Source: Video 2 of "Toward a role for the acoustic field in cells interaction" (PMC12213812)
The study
The authors place human SH-SY5Y neuroblastoma cells on a small AFM cantilever (the nanomotion sensor) suspended above a Petri dish holding other SH-SY5Y cells, and ask whether the two groups influence each other at a distance.

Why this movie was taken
It is one of the time-lapse records of cells on the sensor ("S-cells") and cells or clusters on the dish ("P-cells"). It is a single-panel transmitted-light view with no fluorescent marker; colours do not report a molecule. The dark V-shaped object is the sensor, in the foreground; P-cells lie in a different focal plane. The sensor is coated with APTES to hold cells; the dish is uncoated and allows only weak attachment. The sensor was about 100 µm above the dish in the experiment the text links to this movie. The medium can have slow currents, which small drifting particles can reveal. Cells were kept at 37°C, 5% CO2. Methods state one image every 20 s with a 40x objective; no clock or scale bar is visible in the two frames checked, and frames appear duplicated in the file.

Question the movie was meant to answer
How do the cells and clusters on the dish, and the cells on the sensor, move and change over time, and does their behaviour depend on where they are relative to each other?

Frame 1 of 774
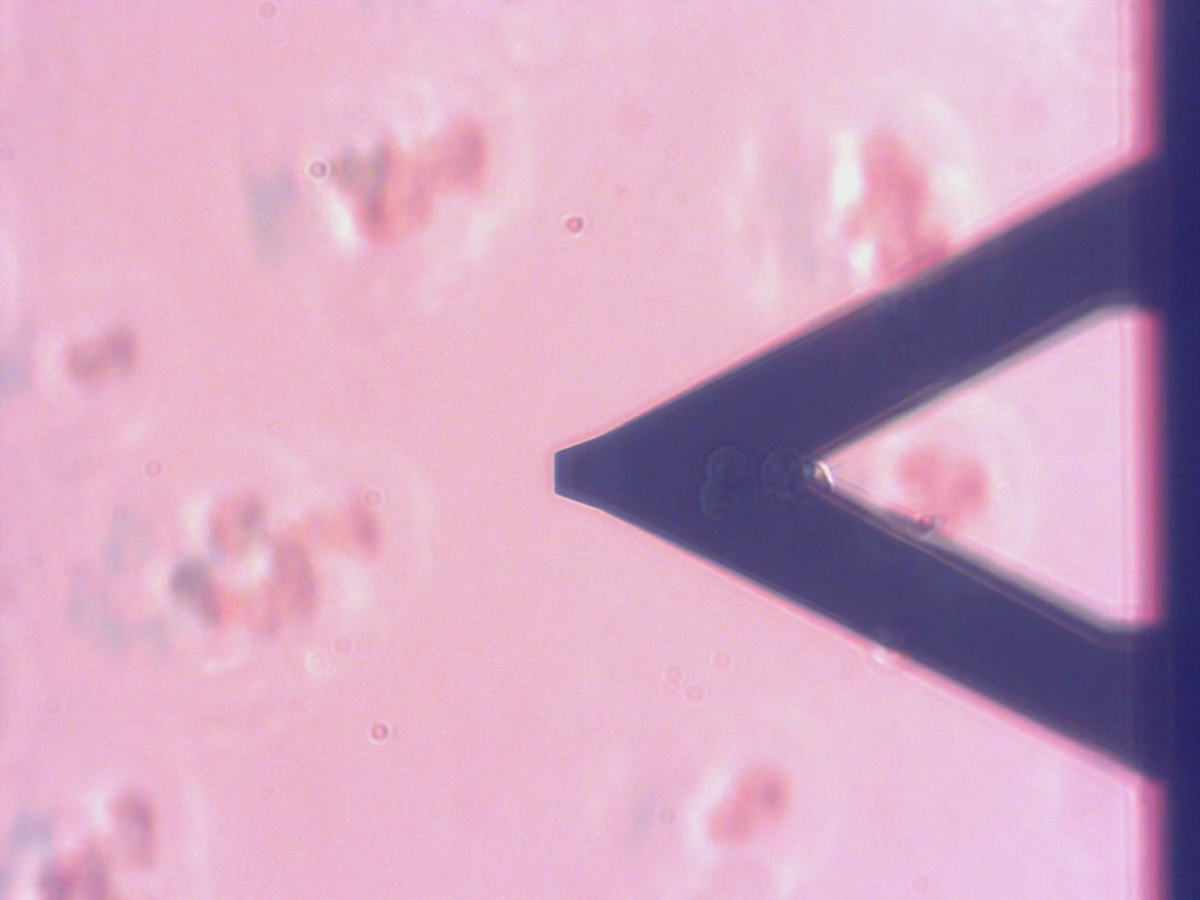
Two populations of human SH-SY5Y neuroblastoma cells share one bath of medium without touching. A few S-cells sit on the sensor, held by its APTES coat, whose amines probably bind the negatively charged cell surface. They are rounded and grouped near the inner fork of the V, and one bulges past its edge, so they show no obvious spreading or neurites yet. Beneath them, P-cells lie on uncoated plastic as separate clumps of several cells, including one visible through the gap between the sensor arms. Their blur comes from lying in a deeper plane, so protrusions cannot be judged.

SH-SY5Y cells normally crawl and change shape by actin assembly and myosin contraction pulling on adhesions. Where the substrate grips poorly, cell–cell adhesion tends to win, which probably favours these clumps; N-cadherin, present in these cells (PMC10409706), is a likely player. Weak anchorage also leaves them easy to displace, by their own forces or by flow.

The experiment asks whether the two groups influence each other across roughly 100 µm of fluid, a gap small secreted molecules could diffuse across within about a minute. One frame shows only the starting arrangement. Any later movement must be compared with what neighbouring cells and loose debris do at the same moment, because slow currents could carry clusters passively.

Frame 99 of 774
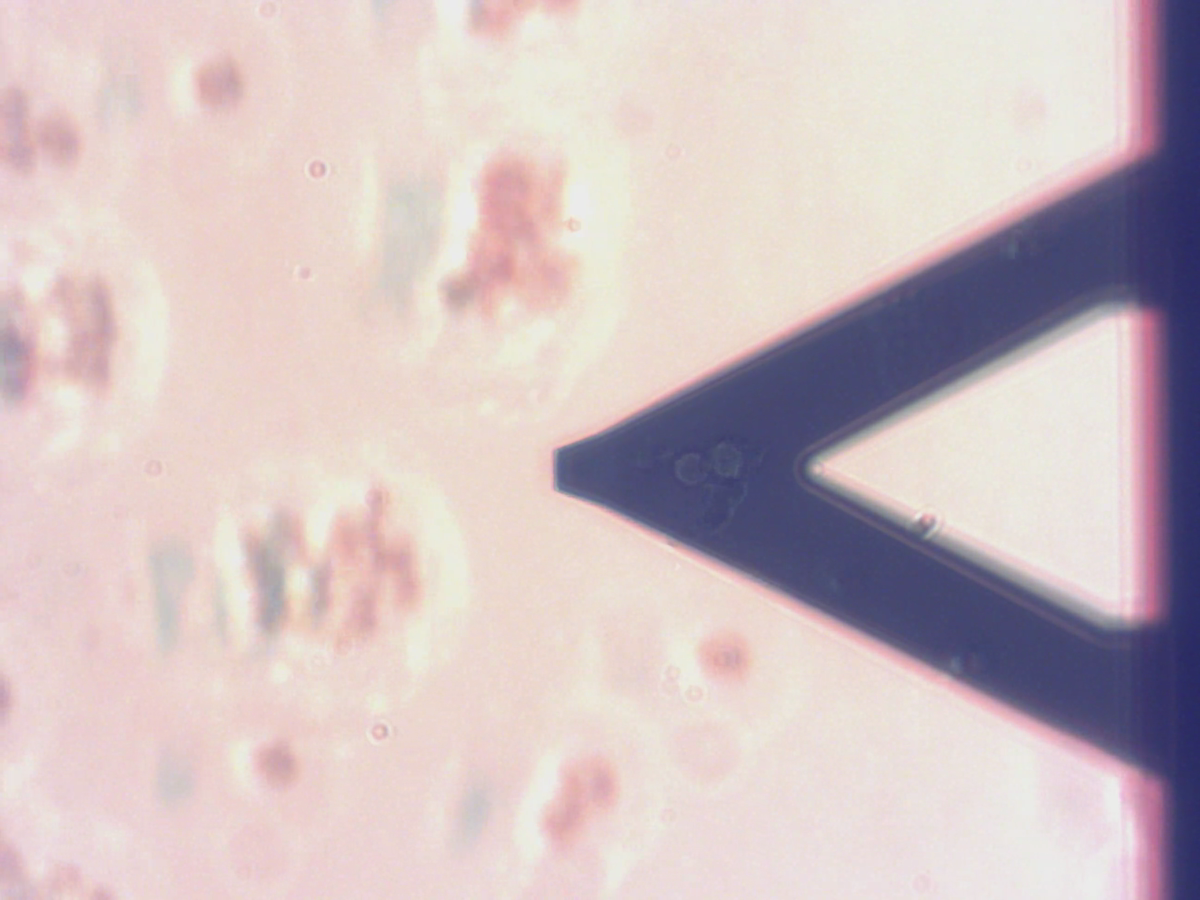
The P-cells are gathering into larger aggregates. The clump beside the upper sensor arm crosses open dish and joins its neighbour, the clump in the sensor gap passes beneath the lower arm and joins another, and a pair at the far edge meets an incoming cluster. The merged groups stay together, consistent with cell–cell adhesion outcompeting weak attachment to plastic. The two sensor-side clumps travel tipward in parallel, roughly a dozen cell diameters in about 11 minutes at the stated interval, far faster than crawling, so a local current probably carries them. Clumps farther away scarcely move then, so the current is not uniform or they grip better. A single cell that emerges from beneath the lower arm soon stops and holds, showing how unequal anchorage is.

The S-cells also rearrange and spread. Two at the inner fork, including the one bulging over its edge, move back to join a stationary pair. From about frame 49, flattened cells push out a thin sheet with a curved edge, probably an actin-driven lamellipodium. The cell nearest the tip puts out blebs and a short-lived process about one and a half cell diameters long. APTES anchorage therefore permits both spreading and rearrangement.

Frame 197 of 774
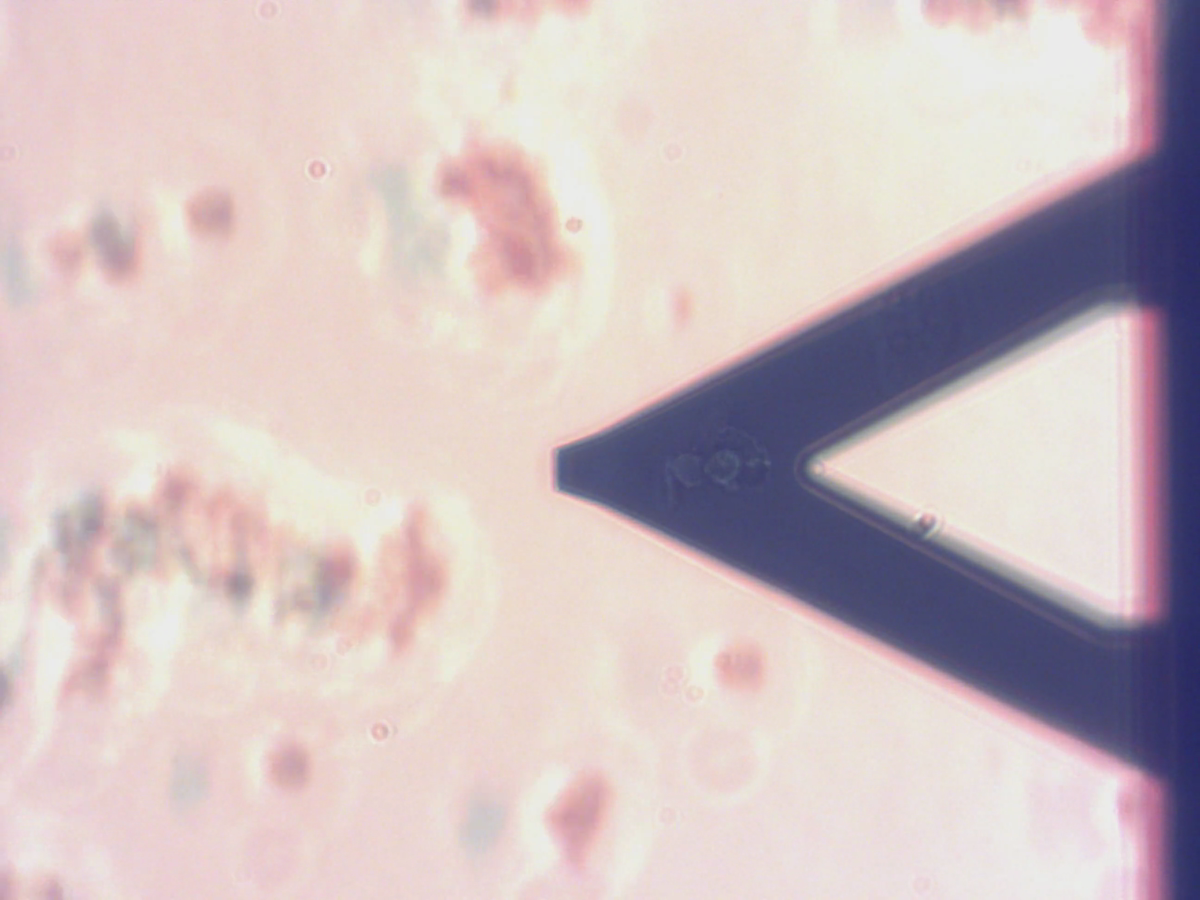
P-cells continue to merge: a large aggregate enters from the far side of the dish, closes on the clump ahead of the sensor tip, and forms one elongated mass. The receiving clump reshapes but hardly travels, so the newcomer makes most of the approach. The joined cells stay in a bent chain, suggesting that adhesions have formed at the contact before cortical tension could round the mass up.

The aggregate crosses several cell diameters in roughly half an hour at the stated interval, still fast for crawling. A lone cell on the same side shifts the same way early, then nearly stops while the aggregate advances, and single cells below the sensor stay almost in place. Small refractile bodies, probably blebs or debris, slide along both sensor arms and drop off, all moving tipward and toward the lower-arm side while the aggregate advances sensorward. One uniform current therefore fits poorly, although flow may differ with height and attachment.

The upper clump changes outline without leaving its site, and another cluster appears near the sensor base. On the sensor, the spread S-cell swings from the lower-arm side of two rounded neighbours to the fork side, where its thin sheet reaches nearly two round-cell diameters across, then re-forms its curved edge toward the upper arm. This looks like active lamellipodial remodelling, and it does not track the P-cells, so coupling is not shown.

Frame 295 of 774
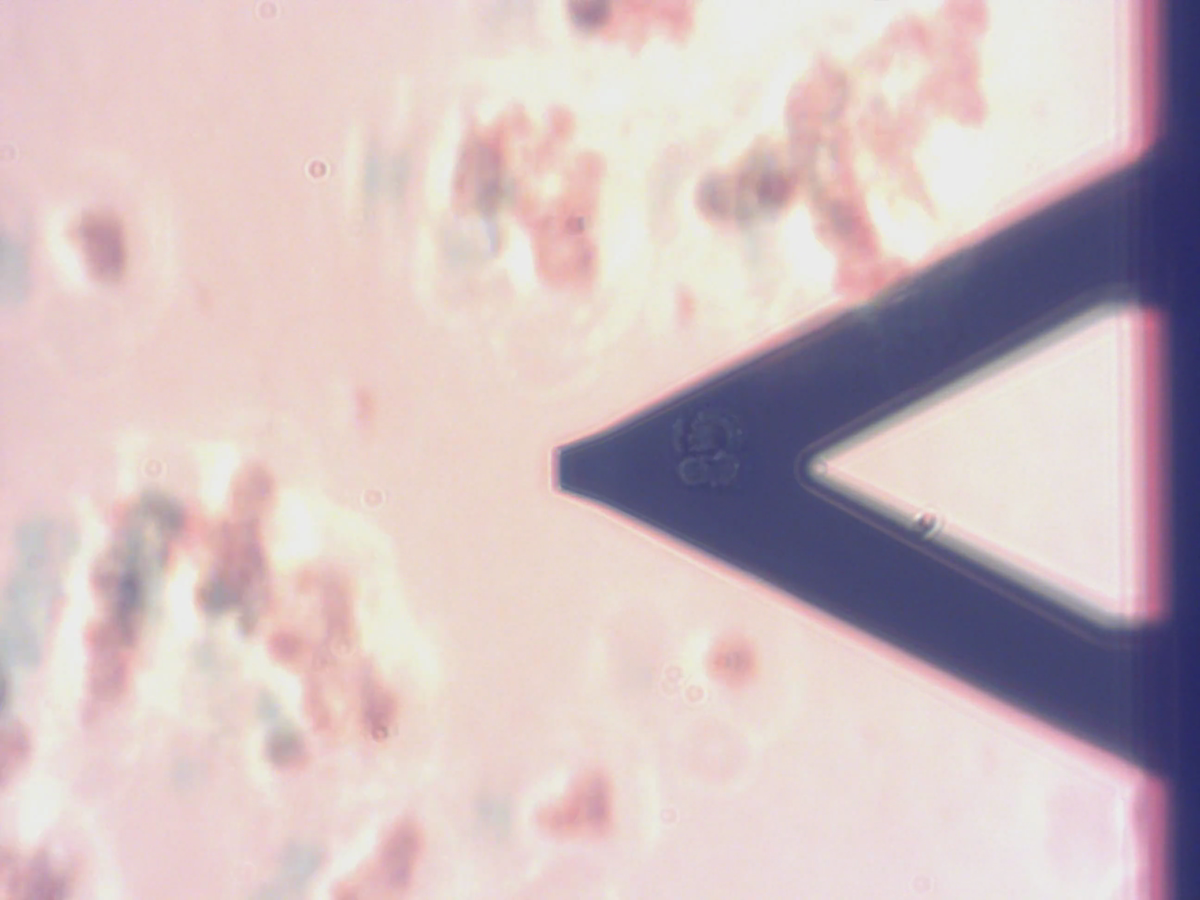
The joined P-cells now contract and fold as a linked tissue. The end nearest the sensor tip first holds its place, then swings down and back, turning the bent chain into a steeper arch without breaking it. Actomyosin tension transmitted through cell–cell contacts probably pulls it in while weak plastic adhesion gives way. A lone cell crosses open dish and docks on the arch, consistent with capture by contact, though its approach could be crawling or drift.

Another large P-cell aggregate enters beside the upper arm, slowly at first, then quickly until its leading edge reaches the arm in projection. A small cluster enters on the opposite side and partly backs away. Single cells below the sensor barely move, so local flow or rolling explains these motions better than one uniform current. Since the arch withdraws as the aggregate approaches, general attraction to the sensor is unsupported.

The S-cells pull from a loose row into a compact rosette. The spread cell keeps re-forming its thin curved edge on the upper-arm side during the first part of the interval, then gathers into a broad, thicker body against its two rounded neighbours. Its APTES attachment thus allows both active spreading and cell–cell cohesion.

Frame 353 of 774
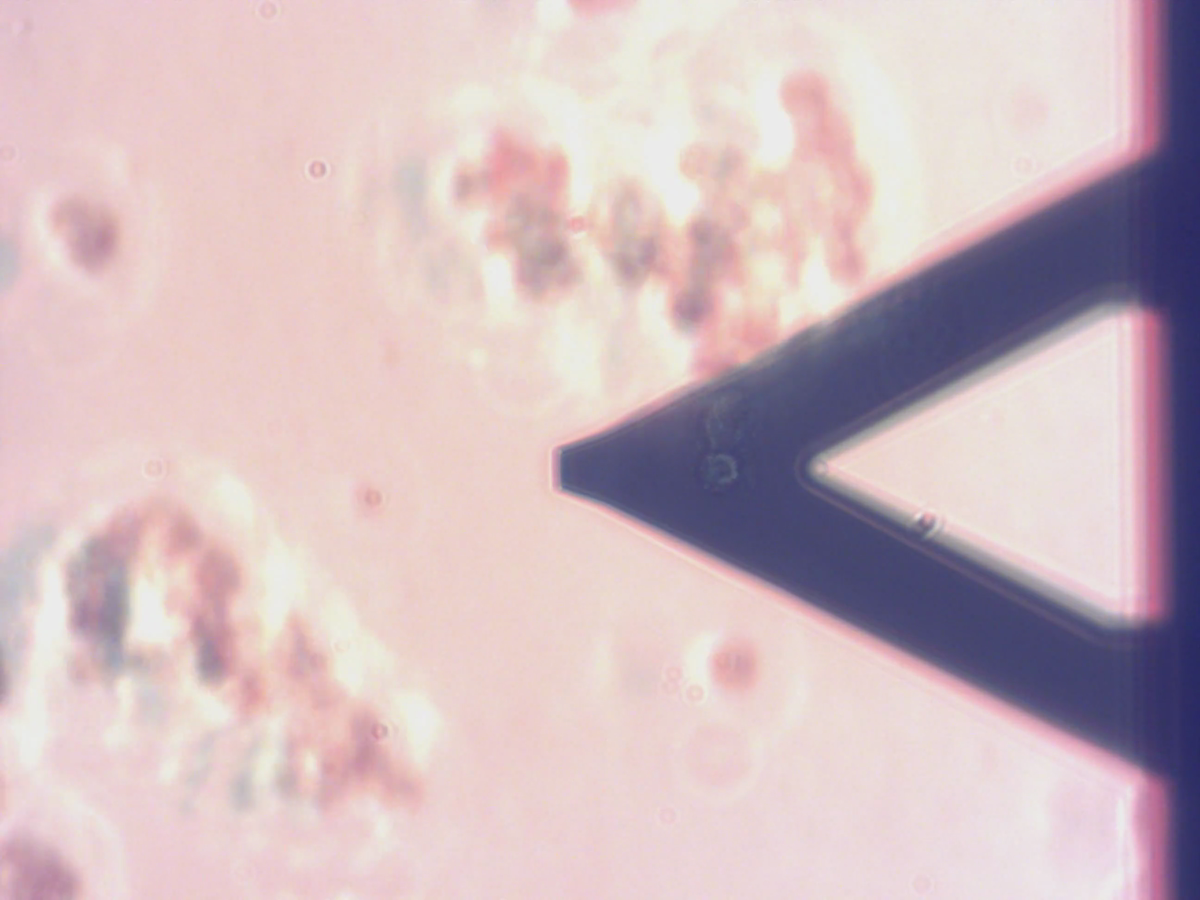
The P-cells repeat the earlier approach-and-gather pattern at two sites. Beside the upper sensor arm, the aggregate draws in its outstretched far end and shifts toward the neighbouring clump, rapidly at first, then slowly. Because that clump keeps its place, the newcomer makes most of the approach, and their gap has almost closed, though defocus hides whether adhesions have formed.

On the arch, a cluster from the outer side docks, first prolonging the end into a hanging limb. The limb then shortens and swings inward while staying attached, consistent with new cell–cell contacts transmitting actomyosin tension against weak anchorage. Another small cluster instead leaves the field, away from the sensor, while the single cell nearby stays put, which again argues against one uniform current or general attraction to the sensor.

The S-cell rosette elongates into a stack. Its two lower cells draw together step by step until only one sharp round outline remains, probably because one overlies the other, while the larger, paler cell shifts toward the upper arm. Light altered by the P-cells nearing that arm could account for its paleness. No S-cell is seen leaving the sensor, and coupling to the approaching P-cells is not shown.

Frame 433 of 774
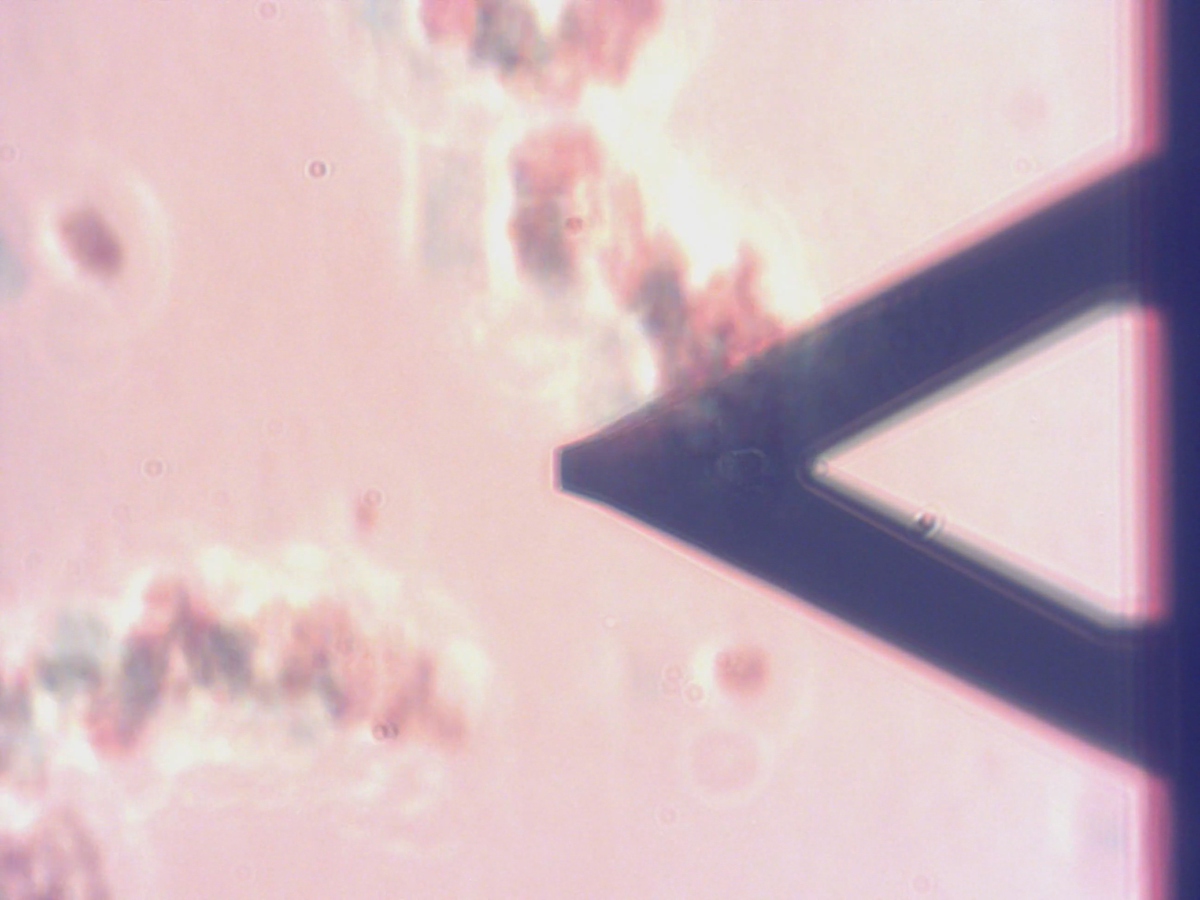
The P-cell aggregates behave as flexible, cohesive tissues rather than steadily rounding up. Away from the sensor, the arch loses its central gap and opens into a shallow band, with its outer end reaching toward cells at the field edge. The limb nearer the sensor lifts, drops, then lifts again while remaining attached. That reversal weakens my earlier picture of steady inward contraction; shifting actomyosin tension, intermittent release from the plastic, or rocking in local flow could each bend it.

Beside the upper arm, the aggregate's long free limb first swings upright, then folds in late and quickly, leaving a compact mass against, or partly under, the arm in projection. It now looks almost continuous with the neighbouring clump, while another large aggregate enters behind them and closes in.

Single P-cells stay nearly put, though one elongates. The sharp S-cell stays round for the first half of the interval, then shifts slightly toward the inner fork, sends thin protrusions that way and lengthens, so it is probably spreading. Its neighbour toward the upper arm stays visible until the P-cells reach beneath it. This activity points away from the P-cells and does not follow them clearly enough to show coupling.

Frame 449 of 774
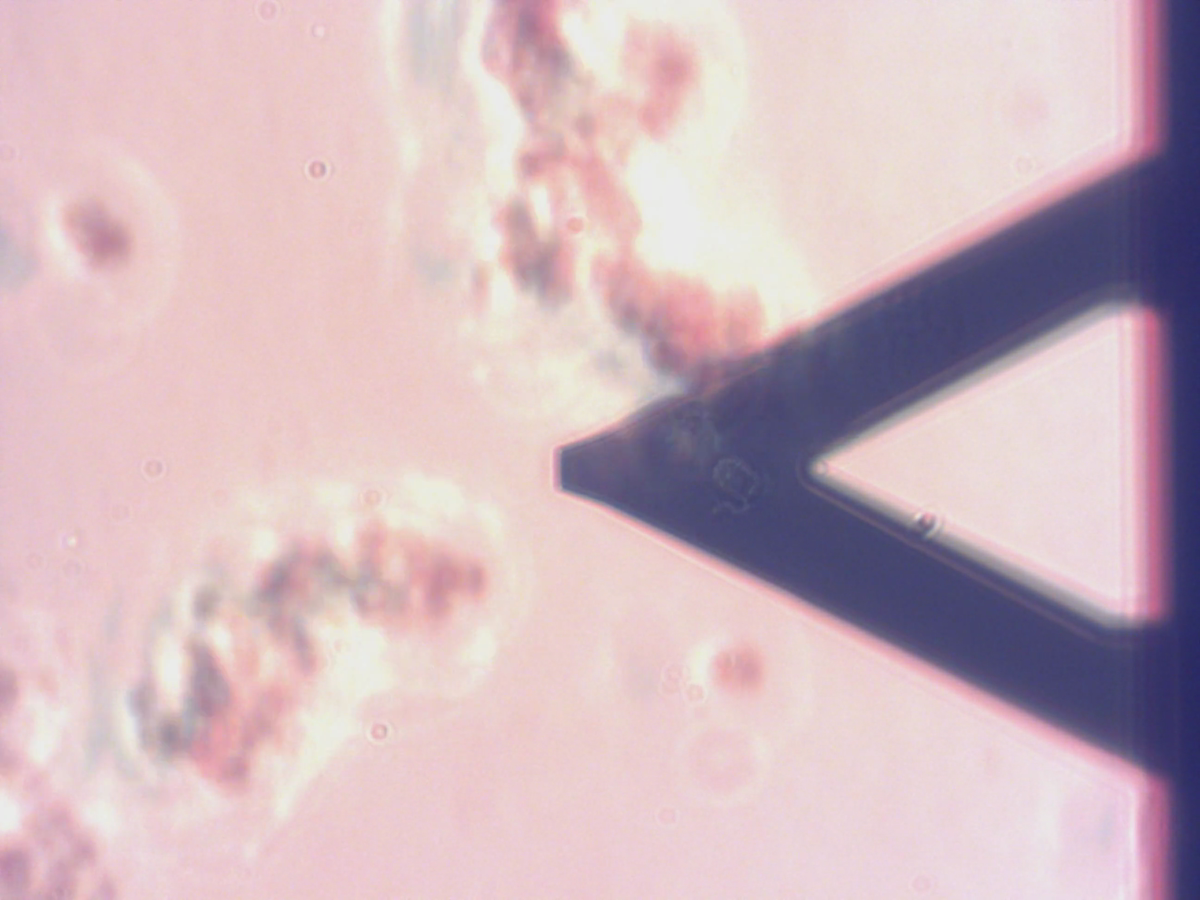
The P-cell band ahead of the sensor tip now pivots and bends as one linked tissue. Its outer end pulls inward from the field edge and swings down, while its sensor-facing end lifts steadily and nears the tip, restoring an arch. Because the ends turn in opposite senses while the cells stay joined, rotation about weak attachments, driven by flow or uneven traction, fits better than contraction alone. A shift of several cell diameters in about 5 minutes, at the stated interval, is too fast for ordinary crawling. Cells left at the edge suggest the outer end's reach made no lasting bond.

Beside the upper arm, the incoming aggregate closes the gap and forms a nearly continuous column with its neighbour, consistent with new adhesion. A side lobe stays distinct, so the mass has not rounded up.

Both groups near the sensor while single P-cells barely move. The sharper S-cell settles into an oval outline and, over the last minute or so, puts out a thin wavy thread on its lower-arm side, facing away from the nearest P-cells. It remains active, but neither the thread's timing nor its direction shows coupling.

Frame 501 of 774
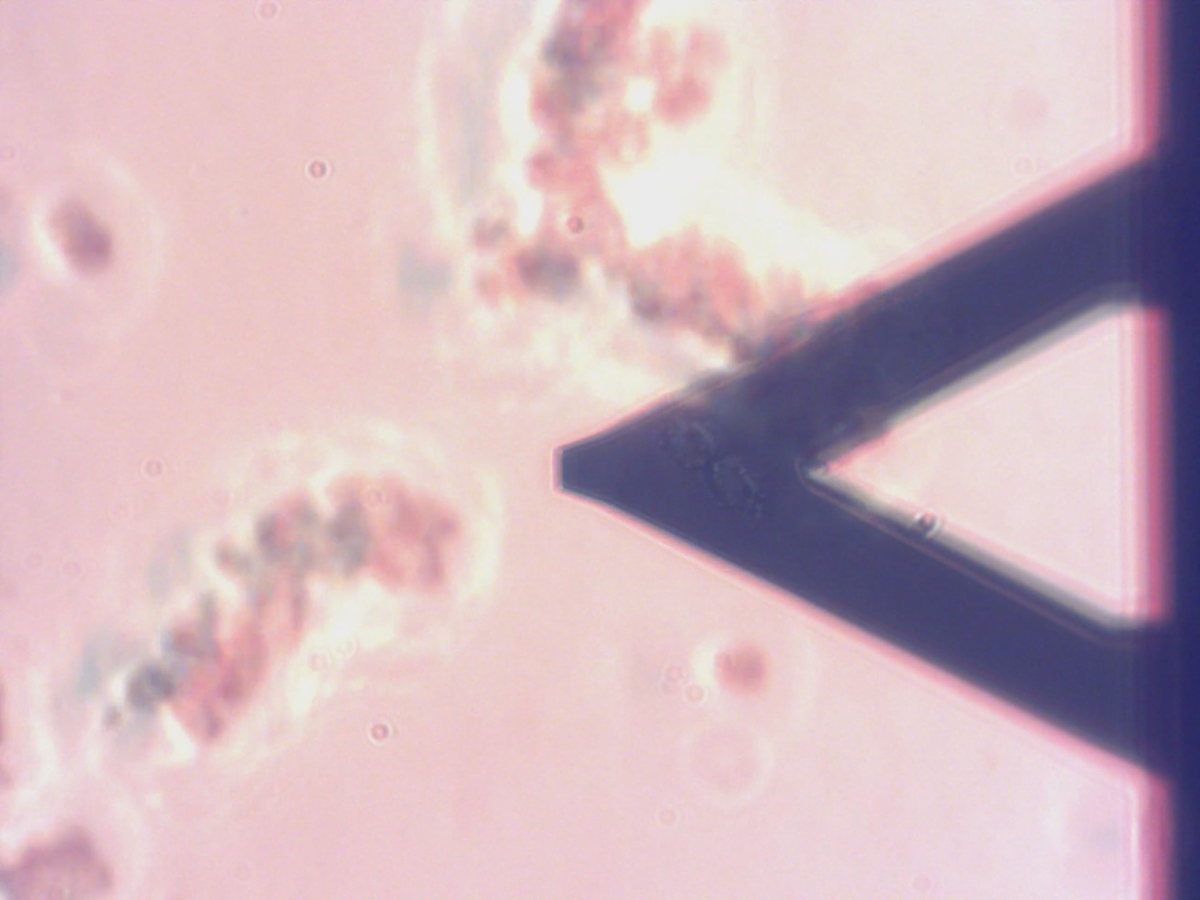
The P-cell band ahead of the sensor tip rocks about a flexible bend instead of moving on: its outer limb swings in to hang below the arch, out to a straighter band, in again, then out. Its sensor-facing end stops advancing and backs off slightly, correcting my impression of a steady approach to the tip. Because the joined cells survive each reversal, their contacts must bear repeated bending. Rocking flow on a weakly anchored tissue, or cycles of actomyosin pull and adhesion release, could both drive this.

Beside the upper arm, the column's lower limb also reverses: it reaches along the arm toward the base, returns toward the tip, where cells show briefly beyond the sensor, then reaches baseward again. The two limbs do not keep a consistent phase, weakening a single shared current. Material finally projects at the inner fork. Both S-cell outlines remain on the sensor then, so it is probably P-cells passing beneath.

Single P-cells barely move. Early on, one S-cell's thin thread reaches about two cell diameters and changes length and direction between successive views, then is drawn in. A neurite-like process or membrane tether bent by flow could behave this way. The second S-cell's outline becomes clear again beside it, without evident coupling.

